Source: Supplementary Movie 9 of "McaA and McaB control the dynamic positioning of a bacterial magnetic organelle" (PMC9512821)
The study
Magnetosomes are membrane-bounded organelles that hold magnetic crystals and are arranged in chains. The authors delete genes in Magnetospirillum magneticum AMB-1, especially in a ~28 kb genomic region called the magnetotaxis islet (MIS), and test how chain organisation and behaviour are affected.

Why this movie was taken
It is the long time-lapse of living ΔMIS cells, which lack the whole MIS; other movies show wild type and single-gene deletions. The cells express Mms6-GFP (green), a marker of crystal-containing magnetosomes. Left panel ("Merged"): GFP over bright-field; right panel ("GFP"): GFP alone. Cells were held under a gellan gum pad at 28 °C in about 10% oxygen and imaged by inclined-beam (HILO) fluorescence microscopy. The printed clock (hours:minutes) runs from 00:00 to 16:52. The legend says frames are 1 min apart, but the clock and frame count suggest about 4 min between distinct images. No scale is given.

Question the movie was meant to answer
Where are the labelled magnetosomes in cells lacking the MIS, and does their position change as cells grow and divide over many hours?

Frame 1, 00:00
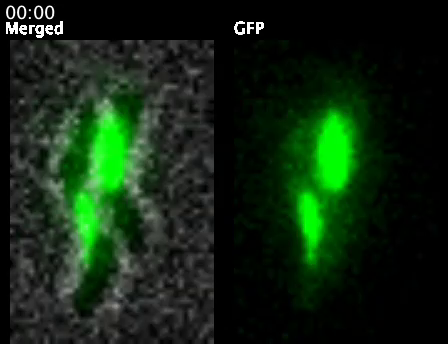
Magnetospirillum magneticum AMB-1 is a spiral bacterium that builds magnetosomes, inner-membrane compartments that each mineralise a magnetite crystal. Held in chains, they add up to a compass needle that aligns the swimming cell with the geomagnetic field. In other work, the actin-like protein MamK forms filaments along the chain, MamJ helps link magnetosomes to them, and the chain follows the cell's long axis. Wild-type AMB-1 typically spreads its crystals from pole to pole in several groups, with empty magnetosomes in the gaps. These cells lack the whole MIS, so the movie tests where crystal-bearing magnetosomes sit without its genes, and whether growth and division move or partition them.

At the start, two neighbouring cells appear to lie side by side, and each holds its Mms6-GFP in one elongated, uninterrupted block. Dark cell body extends beyond both ends of each block, so the magnetosomes occupy the central region and leave the poles nearly empty. That suggests a single compact, midcell chain rather than separated groups, although the signal is saturated and blurred, so small gaps or individual magnetosomes could be hidden. The block in one cell is larger and brighter, probably from more magnetosomes or more Mms6-GFP, though focus could contribute. Neither cell shows a clear division site, and one frame cannot show whether these positions are stable.

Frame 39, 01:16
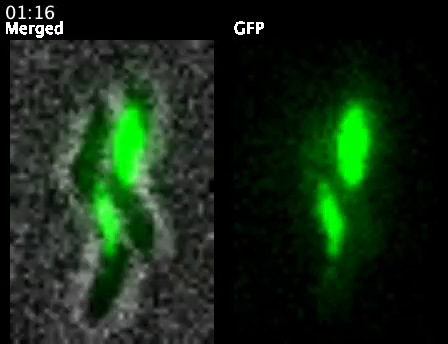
The magnetosome groups hold their places for the first 76 minutes: each ΔMIS cell keeps its Mms6-GFP in one continuous block, with dark cell body still beyond both ends. Both blocks shift slightly, but their cells shift with them, so this is movement of the cells or the field rather than transport along the cell. One refinement to the first note: the brighter block sits somewhat nearer one pole than true midcell, and it keeps that offset.

Such stability suggests that the crystal-bearing magnetosomes are held together and anchored, since loose ones would probably spread or wander over this time. MamK filaments and magnetic attraction between crystals could both contribute, but the movie cannot separate them. The fainter block's tapered end varies in length without lasting change, and saturation would hide rearrangements inside either block. Neither cell clearly elongates or constricts, so partitioning at division is still untested.

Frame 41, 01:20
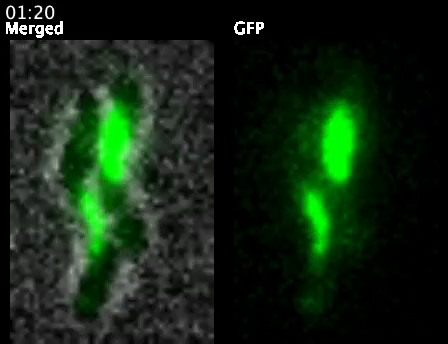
The magnetosomes keep their places within both cells over these four minutes. The two cells and their Mms6-GFP blocks shift sideways together by nearly the same amount, so this is drift of the pair or the field, not transport along a cell. Neither block splits, spreads or moves closer to a pole.

The fainter block now looks slimmer and gently bent, roughly following the curve of its spiral cell. That would suit a chain held along the inner membrane, but a small change in focus or cell roll could also reveal such a bend, so it is not evidence of rearrangement. Dim signal near that cell's far pole is barely above background and could be diffuse or membrane Mms6-GFP; it does not show that a magnetosome has arrived there. Neither cell shows a clear constriction, so this interval adds only short-term stability.

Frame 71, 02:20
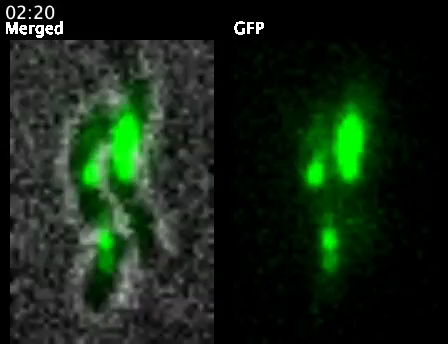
The fainter cell is dividing and shares its magnetosomes between its two halves. By 01:30 its Mms6-GFP block has split into two groups of roughly similar size, with a pale break in the cell outline between them, probably the division site. In retrospect, the bend I put down to focus or roll at 01:20 may have been the start of this.

The gap widens only slightly until 01:58. At 02:00, within a single two-minute step, one daughter swings sideways at the division site and carries its group abruptly closer to the other. The whole daughter moves, so this is the cell bending, probably as its halves come apart, and not transport of magnetosomes. Transport seems to follow: over the next 20 minutes that daughter's group leaves the new pole for the middle of its cell while the far end barely shifts, nearly doubling the gap and leaving dark cell body behind it. The other group has moved less and still lies near its new pole, trailing dim signal inward.

This looks more like active repositioning than growth, which would be slow. In the related species MSR-1, MamK treadmilling is thought to carry chains from new pole to midcell (PMC5059902), so MamK encoded outside the MIS may act here, although the movie does not show it. The neighbour keeps one block.

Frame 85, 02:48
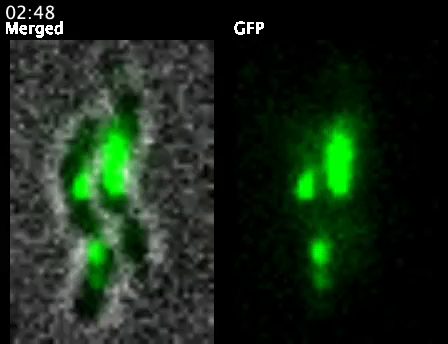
The rapid repositioning in the dividing cell has stopped, and the two magnetosome groups now hold their new places. The gap between them stays about the same from 02:20 to 02:48, while both groups drift along with their cells and the neighbour. A burst followed by a pause fits repositioning better than steady elongation, which would have kept widening the gap. The driver remains unseen.

The outcome is still unequal. One daughter keeps a compact group near its middle, whereas the other keeps its brightest magnetosomes beside the division site, with a dimmer part trailing inward. Those two parts vary in relative brightness and sometimes merge, but without lasting movement, so focus or cell roll could explain it. Recentring in this daughter may be incomplete or slower.

The neighbour keeps its single block. A pale gap between the block and the unlabelled far part of its body could be a constriction or just a turn of the spiral cell, so division there is unproven.

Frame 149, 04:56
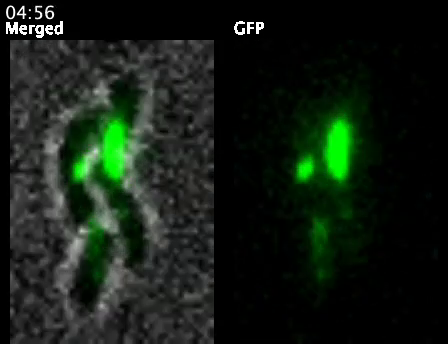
The two daughters keep their magnetosomes in different arrangements for another two hours. One still holds a compact group near its middle, so its new position is stable rather than a passing stop. In the other, Mms6-GFP stays spread along the cell from beside the division site inward. It flickers between one and two spots, then dims to a faint streak by 04:56, with most of the loss late.

That streak could mean a looser chain, but its magnetosomes may also have left the thin illuminated plane. Bleaching probably contributes: the saturated groups would hide it, and the surrounding haze has also faded. Dimming alone therefore does not show that magnetosomes were lost, and this daughter shows no clear recentring.

The neighbour keeps one off-centre block. Its body now runs continuously past the earlier pale gap, which favours a turn of the spiral or a focus effect over constriction. Its magnetosomes have therefore stayed together without division for nearly five hours.

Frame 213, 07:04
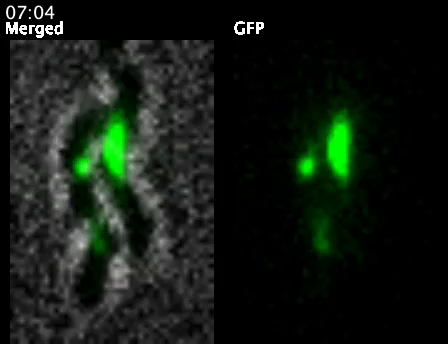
The magnetosome groups largely hold their positions for another two hours. The first daughter keeps its compact group near its middle, almost five hours after the rapid move, so that site is now a lasting one. The neighbour also keeps one off-centre block. Its ends look more tapered at 07:04, but a change in focus or cell roll could do that, and the block has neither split nor travelled along the cell.

In the second daughter, Mms6-GFP stays in the half nearest the division site, sometimes resolving into two weak spots, and its inner end recedes toward that site by 07:04. The magnetosomes could be drawing together, but bleaching or loss of focus could equally hide the inner ones. Either way, this argues against delayed recentring.

No labelled cell clearly constricts, and growth appears slow. A dark body now lies beyond the neighbour's far pole. It could be another cell or an extension of the neighbour, so elongation there is unproven.

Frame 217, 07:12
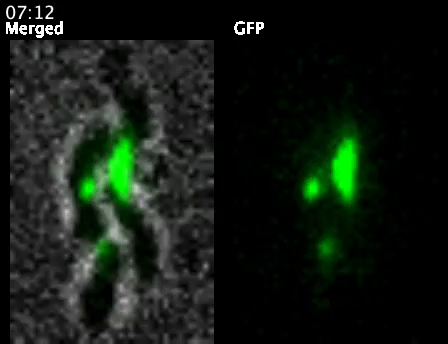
The second daughter's magnetosomes now appear most concentrated at its new pole, the end formed at division. At 07:04 its Mms6-GFP is a faint streak, brightest at the inner end. By 07:08 most signal sits in one spot against the division site, and it stays there to 07:12, with a weak trail inward. The magnetosomes may have gathered into a tighter group, or the cell may have rolled or changed focus and brought a different part of the chain into the illuminated plane. Either way, they are not moving toward midcell.

The pale notch between the daughters is also clearer, consistent with two separate cells, although focus affects its contrast. The first daughter's group and the neighbour's block only drift along with their cells, keeping their spacing, so both still look firmly held without the MIS.

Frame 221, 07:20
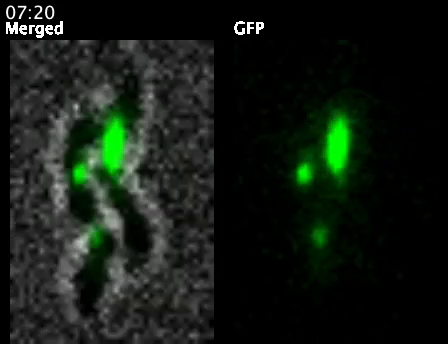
The magnetosomes stay in place within all three cells, and this interval helps explain the second daughter's changing pattern. Its Mms6-GFP forms a spot at the new pole at 07:14, stretches into a faint streak at 07:16, and is a spot again at 07:18 and 07:20. A chain that gathers, loosens and regathers within minutes is possible, but cell roll or a focus change is more likely. This weakens the previous note's suggestion that these magnetosomes had gathered into a tighter group; they still show no recentring.

The neighbour appears to slide slightly past the daughters, carrying its block with it: the block shifts relative to the first daughter's group, yet keeps about the same distance from its own nearby pole. That is cell movement rather than transport along the cell, and fits magnetosomes anchored to their cell. The block also looks slimmer and straighter, probably from roll, without splitting. The first daughter's group remains near its middle.

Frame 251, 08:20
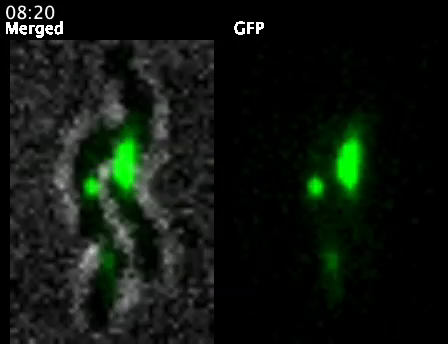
The crystal-bearing magnetosomes stay grouped for another hour, which again points to attachment inside each cell. The first daughter's compact group remains near its middle, about six hours after its rapid move. The neighbour's block stays shifted relative to that group after its earlier slide; the spacing wavers a little from frame to frame, with no second lasting slide. A dim extension shows at one end of the block at 07:40 but does not become a separate group.

The second daughter's group steps away from its sister's group between 07:20 and 07:30, then the spacing stays nearly constant. Some of that step may be inward movement from the new pole, but cell shift or roll could explain it, and no steady recentring follows. By 08:20 a faint streak trails farther inward, within the flicker seen before.

Beyond the neighbour's nearer pole, dark body now runs almost continuously to the field edge, without labelled magnetosomes. If it belongs to the neighbour, the block is closer to midcell than I described; if it is an adjoining cell, the off-centre reading stands.

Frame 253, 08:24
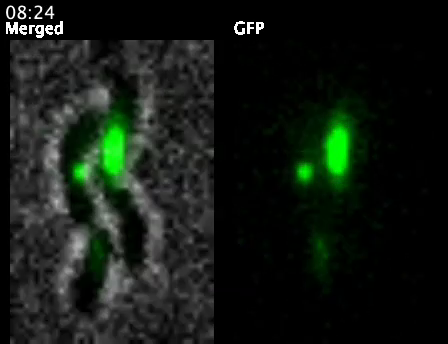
The crystal-bearing magnetosomes stay put inside all three cells over these four minutes. The first daughter's midcell group and the neighbour's block shift by nearly the same amount, together with their cell bodies, and keep their spacing. This is therefore drift of the cells or field, and the slight sliding of the neighbour seen earlier does not continue here.

The neighbour's block looks a little straighter and more even-ended by 08:24, but it neither lengthens nor splits, so roll or focus is the likeliest cause. The second daughter's Mms6-GFP goes from a spot with a trail, to a short spot at 08:22, to a faint streak, still in the half nearest the division site. A chain is unlikely to loosen and regather on every cycle of this flicker, so it probably moves in and out of the illuminated plane. There is still no recentring, and no labelled cell shows a convincing new constriction.

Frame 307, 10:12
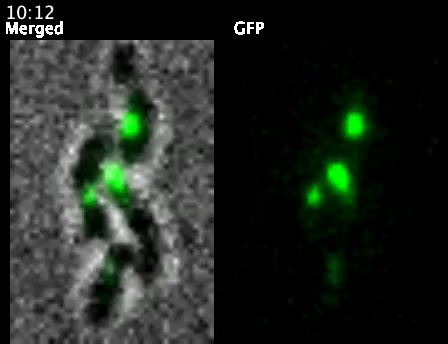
The neighbour is now dividing and splitting its magnetosomes between two daughters, repeating the pattern of the first division. Its single block lasts until 09:36. By 09:54 it is two touching, sideways-offset groups of similar brightness, with a kink and pale gap marking the probable division site. In MSR-1, dividing cells bend to help snap the magnetically linked chain, and something similar may happen here.

By 10:12 the gap has nearly doubled. One group has moved to the middle of the shorter daughter: it approaches the old pole much more than the cell end shifts, leaving dark cell body between it and the division site. The other stays at its daughter's new pole. This again favours rapid, one-sided repositioning over growth, so some recentring seems possible without the MIS. MamK remains a plausible but unseen driver.

The first daughter's group stays put, and the second's faint streak shows no recentring. A clear gap now sets off the unlabelled body beyond the neighbour, so it is probably a separate cell.

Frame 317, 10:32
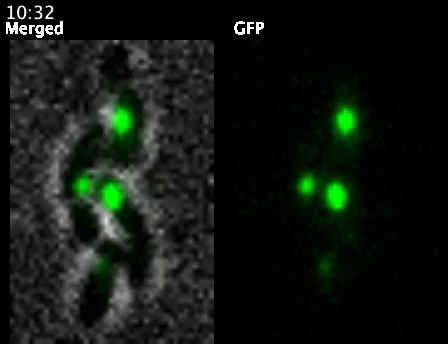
The neighbour's two daughters are now separating, and their magnetosome groups move apart with them. The gap between the groups widens by about 40%, mostly by 10:22, then changes little. A pale gap replaces the kink where the sisters met, which fits completed division.

This phase differs from the earlier one-sided move. The longer daughter slides away from its sister, with its far end shifting the same way, but its group also comes closer to that far end. Roughly half of the new distance is therefore cell movement and the rest is probably a short inward step inside the cell. The group rounds up and loses its inward tail, perhaps through tighter clustering or cell roll, and remains much nearer the new pole than the old one, so it has not recentred. The shorter daughter's group keeps its place near midcell, so the unequal outcome of the first division is repeated so far.

The first daughter's group looks rounder and shifts slightly at 10:32, too briefly to call repositioning. Its sister's faint signal shows no recentring.

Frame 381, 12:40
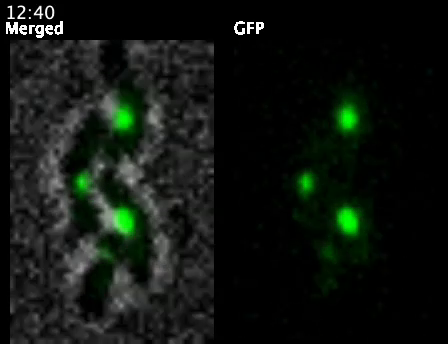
The longer daughter is now recentring its magnetosomes, so the unequal outcome I described after this division was only temporary. Its group stays near the new pole until about 11:14, then moves inward in two steps: a short one by about 11:25, a pause until about 12:00, and a larger one by about 12:30. By 12:40 it lies roughly at midcell, still slightly nearer the new pole, with dark cell body behind it. The distance to the old pole shrinks by about 30%, which points to transport within the cell; growth near the new pole could not close that gap.

The move takes over an hour, much slower than its sister's but close to the hour reported for MSR-1 chains (PMC5059902), so repositioning without the MIS can be delayed and halting. MamK remains a plausible driver.

A small, dim group also appears ahead of the main one, in the old-pole half of the same cell. It follows a tail seen at about 10:50, is present in every image from 10:56 to about 11:50, then comes and goes and is lost by about 12:20 as the main group approaches. Such persistence makes a real outlying group likely, perhaps a few magnetosomes that moved first, though its origin and whether it rejoins are uncertain.

The first daughter's group stays near its middle but looks smaller and dimmer. Its sister's signal remains faint and shows no recentring.

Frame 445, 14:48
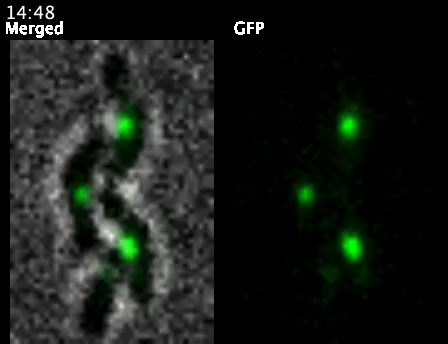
The longer daughter has finished most of its recentring and now holds its magnetosomes in place: its group stays near midcell for two hours, with similar lengths of dark cell body on either side and only a small further approach to the old pole. It moves farther from its sister's group, mostly by 13:22, but its far end shifts the same way, so the cell is mainly sliding with its chain anchored inside. The slow inward move therefore ended near midcell, which suggests a positioning system that works without the MIS, with MamK still only a candidate.

The shorter daughter's group keeps its distance from the old pole to within a small shift, but the visible body on its new-pole side becomes longer around 13:00. The group now sits about a third of the way along from the old pole rather than at the middle. The cell may have elongated at that end, or its tip may simply have emerged from beside its sister.

The first daughter's group moves away from the shorter daughter's in step with the longer daughter's until about 13:28, then most of the way back on its own. Cell sliding could explain this, and the group stays near midcell. A pinch just beyond it at 14:06 does not persist, so it is not evidence of division.

The second daughter's faint Mms6-GFP remains near its new pole. Several signals look weaker, which bleaching could explain without magnetosome loss.

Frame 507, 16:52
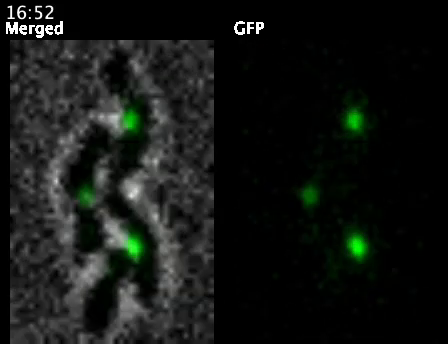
The crystal-bearing magnetosomes stay in one compact group, clear of both poles, in three cells to the end of the movie. The longer daughter and the first daughter keep theirs near the middle, while the shorter daughter's sits about a third of the way from its old pole, so lasting placement away from the poles does not need the MIS. The two daughters of the neighbour keep nearly constant spacing between their groups. The first daughter's group moves relative to the longer daughter's until about 15:30 and then partly back, but its cell ends move too, which fits sliding with the chain anchored inside.

The gap between the neighbour's daughters becomes hard to see. Their ends may have come together or overlap, and this does not undo the evidence for division. The first daughter's signal weakens, and the second daughter's almost disappears, so its final magnetosome position is unresolved; bleaching remains likely.

No group spreads into the several separated clusters typical of wild type. Genes in the MIS are therefore probably needed to space crystals along the cell, whereas grouping and repositioning after division can proceed without them.

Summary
Magnetosomes mineralise magnetite and work as a compass when chained. In these ΔMIS cells, Mms6-GFP shows crystal-bearing magnetosomes held in compact groups that are shared out at division and then usually moved away from the new pole. Two labelled cells begin with one continuous block each, stable from 00:00 to 01:20. The fainter block has split by 01:30. At 02:00 the dividing cell bends abruptly, and by 02:20 one group has moved to the middle of its daughter, where it stays. Its sister's magnetosomes remain near the new pole without clear recentring, and their signal almost disappears by the end.

The neighbour keeps one block until 09:36, which is two sideways-offset groups by 09:54. One is near its daughter's middle by 10:12. The other waits near the new pole until about 11:14, then moves in two steps and reaches roughly midcell by 12:40, with a small dim group ahead of it from 10:56 to about 12:15. All three repositioned groups persist to 16:52, shifting mainly with their cells, although the shorter daughter's ends nearer its old pole. This fits anchoring inside the cell plus active repositioning after division. MamK encoded outside the MIS is a plausible driver, but it is not labelled here.

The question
Without the MIS, crystal-bearing magnetosomes sit in one main group per cell, usually at or near midcell, with both poles largely empty (00:00, 16:52). Their position is stable for hours but changes at division: the block splits (01:30, 09:54), and three of four daughter groups move from the new pole to near midcell (02:20, 10:12, 12:40). In the paper's wild-type movie, two groups persist in each half of the dividing cell and stay in place afterwards, as wild-type AMB-1 magnetosomes also do in earlier work (PMC5550748). No ΔMIS cell shows that lasting arrangement; the small outlying group of 10:56 to about 12:15 and the two weak spots in the second daughter are fainter and less regular.

The movie answers the question partly. Grouping, partitioning and repositioning are clear, but only two divisions are seen and one daughter's outcome is unresolved. Saturation, blur and fading could hide small gaps or dim magnetosomes. This movie cannot say which MIS gene matters; a later study finds that losing mcaA, mcaB or both gives one continuous midcell crystal chain and that McaA and McaB alter MamK dynamics (PMC13170167).

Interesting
1. Sister cells recentre on different schedules: one group moves soon after the split, the other after more than an hour or not detectably. MSR-1 chains take about an hour to move from new pole to midcell (PMC5059902), so ΔMIS cells resemble that species. The sisters may inherit different MamK filaments or tethers, or differ in anchoring at the new pole. The MIS also carries a second actin gene, mamK-like (PMC13170167), whose loss could contribute. Two divisions cannot establish a rule. Imaging labelled MamK with Mms6-GFP across many divisions, and repeating in ΔMIS ΔmamK cells, would test this.

2. Both divisions include an abrupt sideways kink within one two-minute step (02:00, 09:54), just before the fast group moves away. Bending may help separate a magnetically linked chain, as proposed in MSR-1, although at 02:00 the groups were already apart, so there it may only reflect the daughters coming apart. I am unsure, because roll and the spiral shape could mimic it. Faster imaging of magnetic and crystal-free cells would help.

3. The first division's daughters show no convincing further division for almost 15 hours, and all groups dim. AMB-1 under similar imaging doubled in 6 to 10 hours (PMC5550748), so these cells seem slow. Light or oxygen may limit growth, with bleaching or little new Mms6-GFP adding to the dimming. My confidence in any one cause is low. Comparing light doses and division rates, plus electron microscopy for crystal counts, could separate these.

